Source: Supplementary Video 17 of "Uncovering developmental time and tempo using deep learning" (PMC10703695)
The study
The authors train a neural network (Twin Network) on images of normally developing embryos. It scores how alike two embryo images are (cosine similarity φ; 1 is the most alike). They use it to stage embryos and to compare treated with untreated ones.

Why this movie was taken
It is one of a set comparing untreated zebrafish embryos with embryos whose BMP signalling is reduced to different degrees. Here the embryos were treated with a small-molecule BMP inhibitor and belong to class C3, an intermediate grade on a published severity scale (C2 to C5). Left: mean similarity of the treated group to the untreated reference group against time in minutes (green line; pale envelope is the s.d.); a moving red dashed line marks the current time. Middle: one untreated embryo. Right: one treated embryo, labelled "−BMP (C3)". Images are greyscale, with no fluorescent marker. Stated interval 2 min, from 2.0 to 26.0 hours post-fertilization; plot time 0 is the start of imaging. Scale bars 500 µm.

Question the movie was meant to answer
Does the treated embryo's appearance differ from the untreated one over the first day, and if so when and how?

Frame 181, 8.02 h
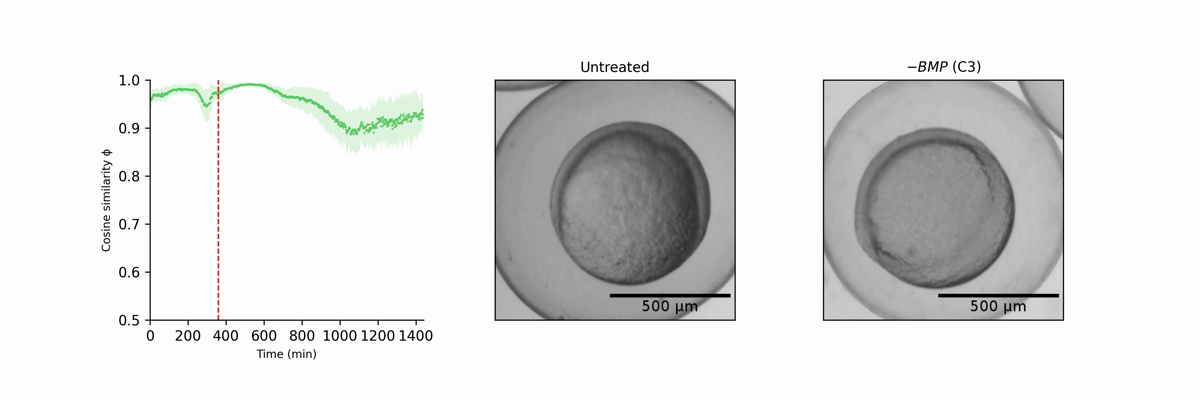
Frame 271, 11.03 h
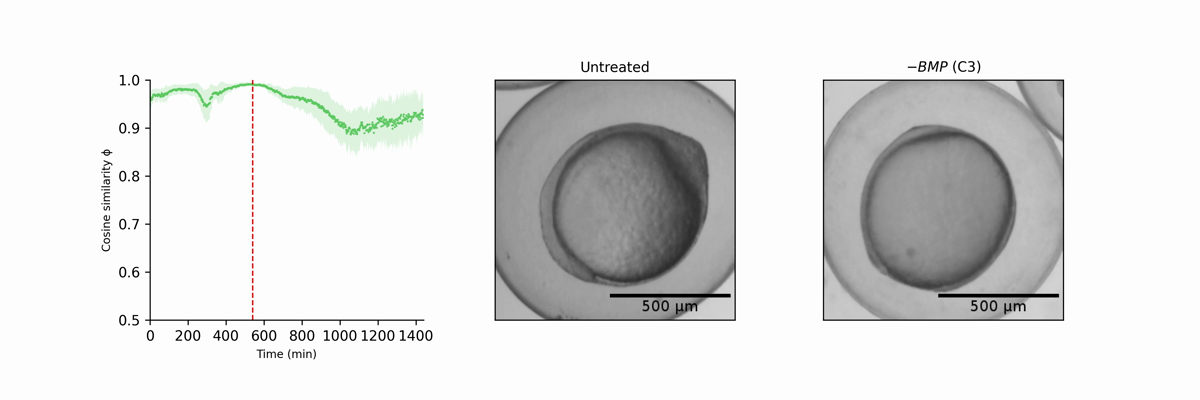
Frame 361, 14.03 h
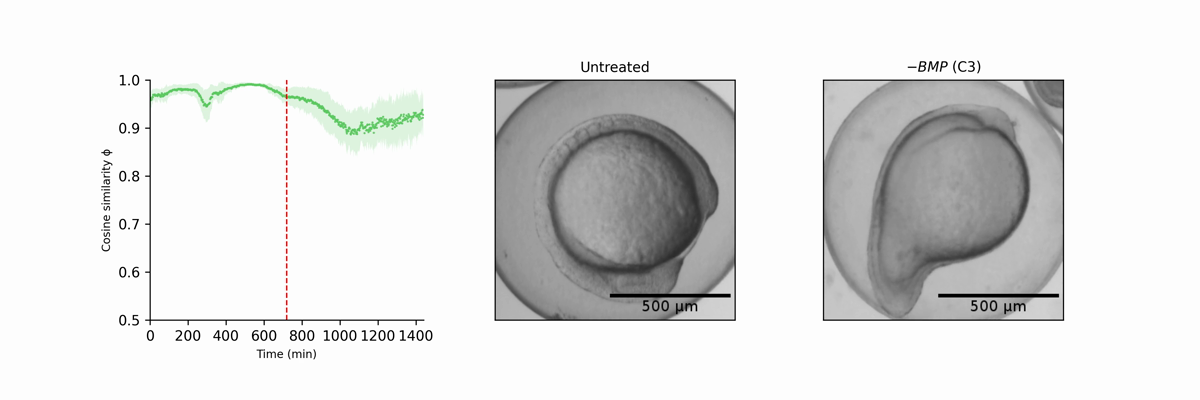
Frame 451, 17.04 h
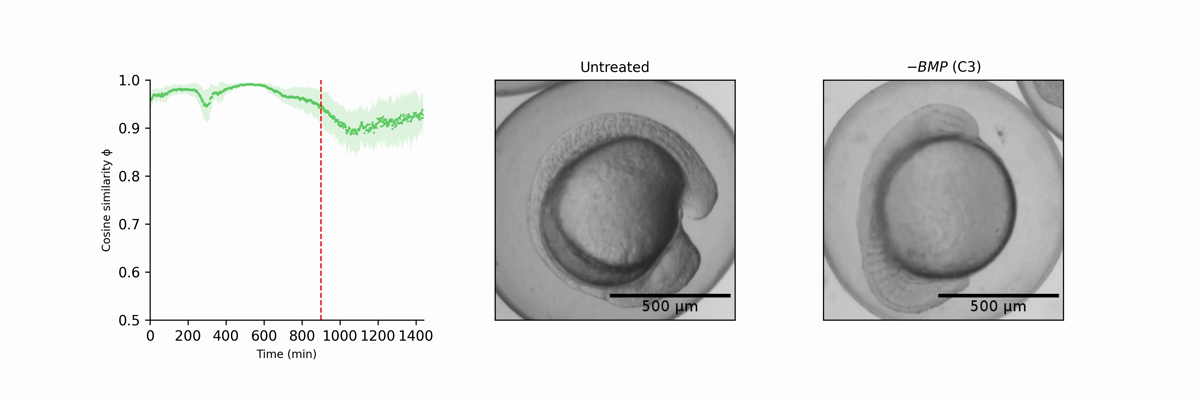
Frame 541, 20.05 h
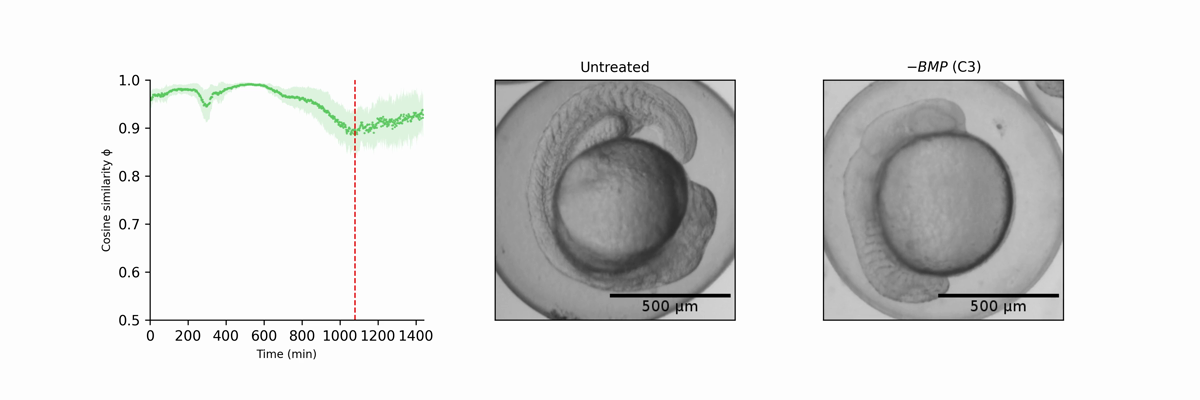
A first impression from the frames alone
The treated yolk is squeezed into a pear and then recovers to a near-sphere within about an hour, instead of staying narrowed. Seen: the yolk turns oval (11.59 h), gets a concave flank (12.26-12.96 h) and a yolk-filled posterior projection (13.63-14.33 h). By 15.00-15.70 h the yolk has drawn back and is round, and it never forms a yolk extension. Established: strongly dorsalized zebrafish embryos elongate at early somite stages, and the most severe ones can rupture. Inference: in this intermediate embryo the constriction either relaxes or slips off the yolk. That would make intact survival versus bursting a mechanical branch point set by how far the constricting dorsal or paraxial tissue reaches round the yolk. The rounding is unexplained by fate loss alone.

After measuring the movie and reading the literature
Squeezed yolk rounds up, even before one rupture
In six of six filmed zebrafish embryos with reduced BMP signalling, the yolk was drawn into a pear shape at about 12 to 14 hours and then became nearly round again, and the one embryo of these that ruptured did so about two hours after its yolk had rounded.

Too little BMP turns ventral tissue of a zebrafish embryo into dorsal tissue. It is already written that in the severest mutants expanded somites constrict the yolk until it bursts (PMC3907431). The first reader saw the yolk of an intermediate (C3) embryo become a pear and round up again, and proposed that this decides survival.

What cannot be tested comes first: these are bright-field outlines of one embryo per class. Tension, recoil and tissue boundaries are not visible, so the cause of rounding is open.

The shape change is real. The C3 yolk goes from aspect ratio 1.09 (10.4 h) to 1.43 (13.2 h) and back to 1.01 (15.0 h). A yolk tongue in the tail bud shrinks from about 14.0 to 14.9 h; a sharp step in my trace at 14.2 h is partly the tracer losing it. The whole recovery takes about 1.8 h.

It is not merely a change of view. The rounded disc is wider than the pear in C3 (611 against 566 µm), C4 (587 against 528) and SV7 (645 against 555), at nearly constant volume. Two results are weaker. In C2 the disc is no wider than the pear and traced volume falls about 16%, perhaps because the tracer drops the tongue. In C5 the trace includes the tail mass and never drops below about 1.3 in the hour after rounding by eye, so C5 rests on my eye. Some axis roll also occurs in C3.

With those limits, 6 of 6 BMP-reduced embryos elongate and return to near-round: C2, C3, C4, C5, swirl and the SV7 embryo, whose class is not stated. The untreated yolk stays round by eye. Peak elongation tends to be larger in severe embryos, but C2 and C3 do not separate, nor do C4 and C5, so I claim no dose law.

The branch point fails. All six rounded; one ruptured. The SV7 embryo was at aspect ratio 1.04 at 16.1 h, near-round at 18.0 h, and ruptured at about 18.1-18.3 h. Rounding was not enough for survival. A dark granular patch spread on its surface beforehand; whether the covering tissue failed is inference. One rupture cannot say how others burst.

The best explanation, inferred, is that the squeezing tissue gathers into the tail mass and leaves the yolk, which rounds up; relaxation in place remains possible.

The source paper pictures an oval embryo in Fig. 4a and plots only similarity in Extended Data Fig. 6; text passages, supplementary text and peer review passages do not discuss the recovery. I found no paper reporting it, but the original mutant papers were not opened. This is a modest extension of a known phenotype.

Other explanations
1. Rotation of a fixed pear out of profile. Test run: width and volume. C3, C4 and SV7 give a disc wider than the pear (611 against 566, 587 against 528, 645 against 555 µm) at nearly constant volume, which excludes it as the main cause. In C2 the width test does not exclude it (528 against 524 µm), but that embryo stays in side view while its yolk shortens. Likelihood 3%.
2. Relaxation in place without slipping. Not testable here; about 30%.
3. Yolk loss or use. Excluded as the main cause in C3, C4 and SV7; a contribution in C2 is possible (traced volume falls about 16%, partly because the tracer drops the tongue). About 5%.
4. Exaggerated ordinary axis elongation, with the tail lifting off the yolk. Overlaps with the best explanation; timing in C2 (tail everting at 14-15 h) fits.
5. Tracing artefact. The shapes are plain by eye; the artefact affects exact times and the C5 values.

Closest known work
Nearest opened: PMC3907431. Its introduction says that in severe zebrafish swirl/bmp2b and somitabun/smad5 mutants anterior somites expand, constrict the yolk and cause it to burst, and that swirl embryos are more elongated at bud to early somite stages. Same: elongation and constriction, bursting. New here: the yolk re-rounds in 6 of 6 embryos, and 1 of 1 rupture followed re-rounding. 
PMC3814294 (opened): ints6 dorsalised embryos lysing before or near 100% epiboly; C5 lysis before 24 hpf; earlier event, no re-rounding in the passages read. 
PMC10250202 (opened): same laboratory, BMP-inhibited embryos frequently disintegrate; no yolk-shape analysis in the passages read. 
PMC7416079 (opened): yolk-free explants, not relevant to yolk shape. 
PMC2652113 (abstract only): betty boop, margin constriction bursts the yolk at mid-epiboly. 
The original swirl, somitabun and severity-scale papers were not opened and could describe the recovery.

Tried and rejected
Rotation as main cause. Spliced or repeated frames. Survival branch point. A clean dose law: C2/C3 and C4/C5 are not separated, withdrawn. Calling SV7 "high-dose": its dose and class are not stated in its caption, withdrawn. "Volume conserved at all severities": C2 falls, C5 not measurable, withdrawn. First tracing used a cropped panel and was rerun. Not used: C4 traces that jumped to the panel edge (several frames, including 13.4 h), C3 width at frame 403 (binning error), SV7 after 16.6 h, untreated AR values that cut through the head.

